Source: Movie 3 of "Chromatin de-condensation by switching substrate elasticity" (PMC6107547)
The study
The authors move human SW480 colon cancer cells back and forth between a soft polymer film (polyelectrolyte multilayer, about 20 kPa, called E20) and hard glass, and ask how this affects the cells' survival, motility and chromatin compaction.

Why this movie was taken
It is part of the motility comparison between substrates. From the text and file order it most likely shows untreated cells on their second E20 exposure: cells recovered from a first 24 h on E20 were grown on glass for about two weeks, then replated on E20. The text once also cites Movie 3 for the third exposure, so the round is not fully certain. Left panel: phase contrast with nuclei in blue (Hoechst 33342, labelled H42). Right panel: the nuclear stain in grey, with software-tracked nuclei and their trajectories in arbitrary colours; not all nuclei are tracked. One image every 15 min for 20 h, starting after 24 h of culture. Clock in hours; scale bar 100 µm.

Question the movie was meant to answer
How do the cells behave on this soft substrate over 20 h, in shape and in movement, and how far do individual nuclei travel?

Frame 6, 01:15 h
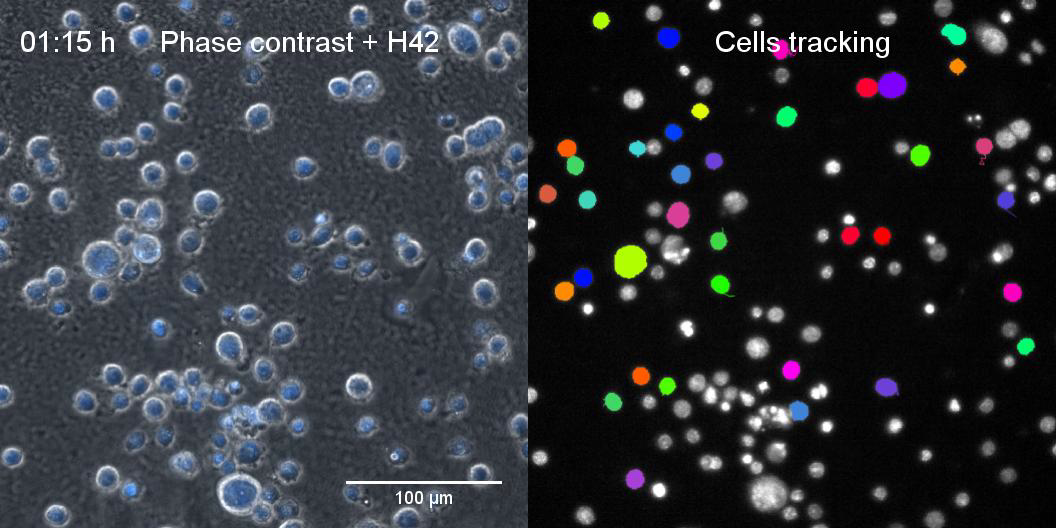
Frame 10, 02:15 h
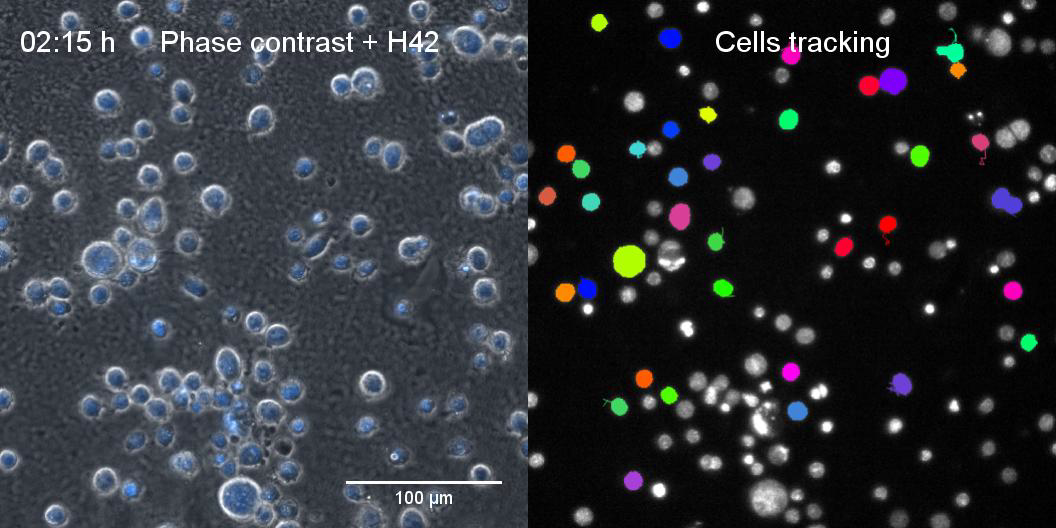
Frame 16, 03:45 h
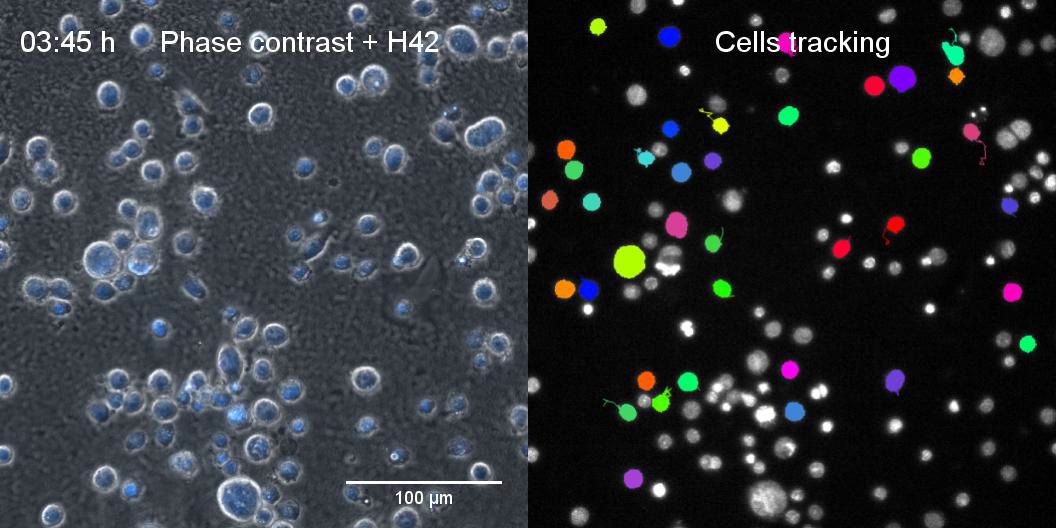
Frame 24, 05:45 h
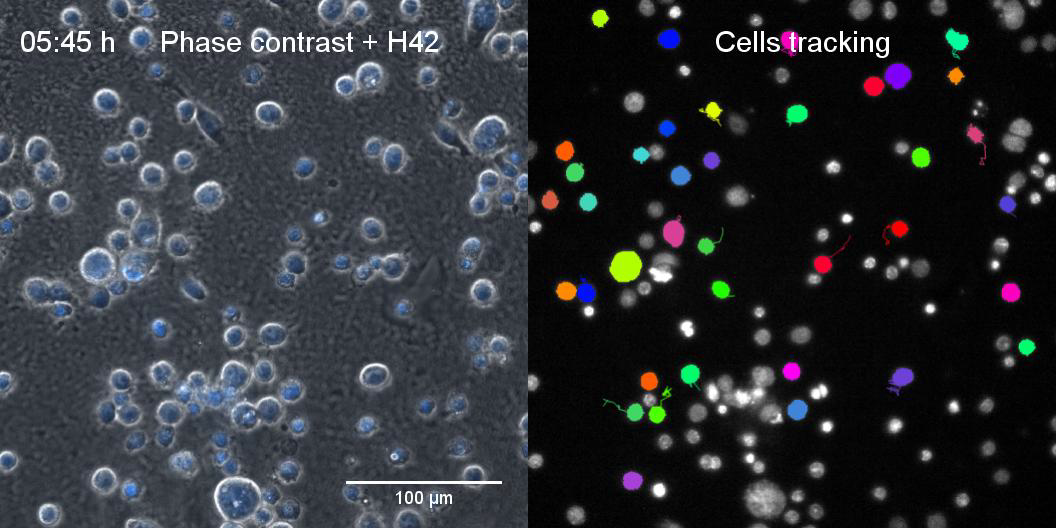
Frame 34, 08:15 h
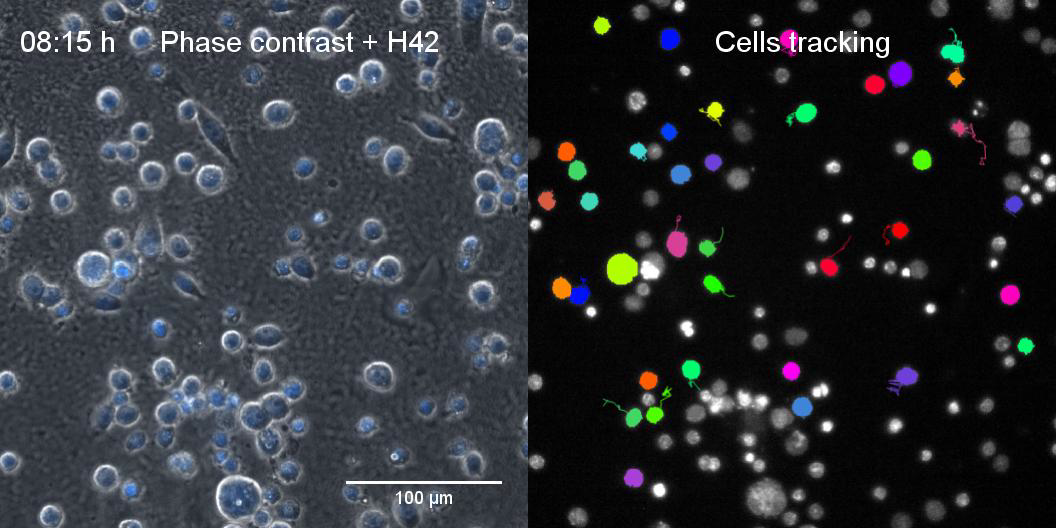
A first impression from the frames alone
A faint micronucleus-like body moves about half a turn around the pale nucleus, hours before the cell dies. In the nuclear close-up, a small faint Hoechst-positive dot lies left of the pale nucleus at 01:30. It lies at the upper left at 02:15, near the top at 02:45 and at the right from about 03:15–05:00, and it stays at the right until about 08:30. The cell had just left chromatin condensation without dividing and dies at 08:45–09:15. Lagging or unattached chromosomes are known to form micronuclei at mitotic exit, so the dot would strengthen the slippage reading. Its swing would imply that the nucleus or cytoplasm rotates inside a round, weakly anchored cell. The sequence of failed mitosis, micronucleus and death about 8 h later is an inference from one cell. The dot is faint and could be debris rolling on the surface.

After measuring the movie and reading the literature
Stained speck circling one cell, probably surface debris
In one rounded colon cancer cell out of the 78 untracked nuclei followed in this movie, a faint DNA-stained speck swings more than half a turn around the nucleus before the cell dies, but it rides at the cell's outer edge, was there before the nucleus became uniform, and moves together with other material, so it is more likely attached debris or a surface bleb than a micronucleus.

Two things cannot be settled here. There is no membrane or envelope marker, so inside and outside the cell cannot be separated, and the test of whether the nucleus itself turns was inconclusive.

The speck is real, in one cell. Beside a rounded cell on the soft film, a faint Hoechst-positive body passes from the left (01:30) over the top to the right and slightly below (06:30), about 215° clockwise, then swings back about 50° before the cell blebs and its nucleus collapses at 08:45-09:15. It was measured in 26 of 29 frames; it fades around 04:00-04:45, so identity there is inferred. Panel registration is within 0.2 px. Of 78 untracked nuclei followed in this movie it is the only one with a sweep over 100°.

It does not behave like a micronucleus born at mitotic exit. Stained material already lies at the lower left in the first frame, before the uneven chromatin relaxes, and links to the later dot. A second stained body and a patch of phase granules keep a roughly fixed angle behind it in 13 of 13 frames each. The dot is beyond the bright phase rim's peak in 26 of 26 frames.

One measurement goes the other way: in 7 of 26 frames the dot is within the rim's outer half-maximum, and in about frames 25-29 it sits on the edge of a thin lamella, where cytoplasm is possible. So I claim an edge-bound body, most likely attached debris or a bleb, not proof that it is extracellular.

The supposed failed mitosis is weak. Three true divisions on glass show a plate and a 28-38% fall in nuclear area; this nucleus stays at 402-429 px while its chromatin evens out. The movie starts mid-event, so an earlier mitosis is not excluded.

Seen: the speck, its turn, shared motion of peripheral material, later death. Untested: where the material came from, what turns the cell, and any link to death.

Elsewhere, one comparable but fainter sweep occurs in Movie 4 (1 of 57 tracks), none in Movies 1 or 5 (0 of 28, 0 of 53); Movie 7 had too few tracks. The source text, Figs 1-3 and Figs S3 and S6 do not show it. Chromatin buds in surface blebs (PMC3206950) and death of micronucleated cells (PMC2851613) are known. What remains new is one turning cell with stained material at its edge.

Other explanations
1. Micronucleus from failed mitosis (slippage), about 10%. For: compact, stained, stays with one cell; uneven bright chromatin at f1-4 becomes uniform by f6-8; mean 152 to 119 by f10 while other grey nuclei go 140 to 129. Against: stained material precedes the relaxation; more than one body; position at the edge. Control now run: 3 true divisions on glass (Movie 1) show a clear plate and area falling 440 to 294, 441 to 317 and 529 to 326 px (about 28-38%); this cell shows 402, 429, 408 px at f1, 6, 10, no such change. Limit: the movie starts mid-event, so an earlier mitosis cannot be excluded, and the control is on glass.
2. Interphase chromatin bud in a surface bleb, about 12%. Fits the edge position, early presence and lamella frames. Against: no stalk and no origin from the nucleus resolved.
3. Debris rolling independently round a still cell, about 5%. Against: second body and granules keep their offset. The inconclusive nuclear test leaves it open that only surface material moves.
4. Noise, ghost, panel shift or tracking overlay, about 1%. Against: persistence, strength, registration, grey pixels.

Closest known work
Nearest: PMC3206950 (opened, passages): COLO 320/HeLa chromatin buds caught in surface blebs, live Hoechst and lamin imaging. Same: DNA body at the edge of a cancer cell. Differs: serum- or drug-induced, stalk and origin shown, no orbit in the passages read.
PMC2851613 (opened, passages): HeLa under hydroxyurea; apoptosis in 16/53 micronucleated vs 38/321 normal cells, so a link from micronucleus to death is already known.
PMC7502055 (opened, passages): HeLa micronuclei mostly persist; extrusion rarely or never seen.
PMC3805547 (opened, passages): same cell line on soft films; abstract reports more segregation errors at lower stiffness; no micronucleus or slippage passage returned.
PMC5447133 (abstract only): chromatin from dying cancer cells reaches bystander cells.
PMC6107547 (source, opened): nuclear material released by dying cells.
Left as new: only the roughly 215° turn of edge-bound stained material in one cell. Two searches on nuclear or cell rotation returned nothing close, which is weak evidence of absence.

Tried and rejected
Nuclear-texture rotation: positive control worked, result on this nucleus depends on which angular modes are removed, so no claim. Peripheral-ring stain correlation follows the dot but includes it, so not independent. Step-by-step phase-ring correlation too noisy. Second body and granules not used after f22 because a neighbour intrudes. My first statement that the dot lies outside the cell was too strong: 7 of 26 frames and the lamella frames do not support it. Division detector in Movie 1 gave 6 hits; 5 were displayed, of which 3 are true divisions and 2 segmentation merges; the sixth was not displayed. Satellite rates between movies are descriptive only, since display scaling differs.

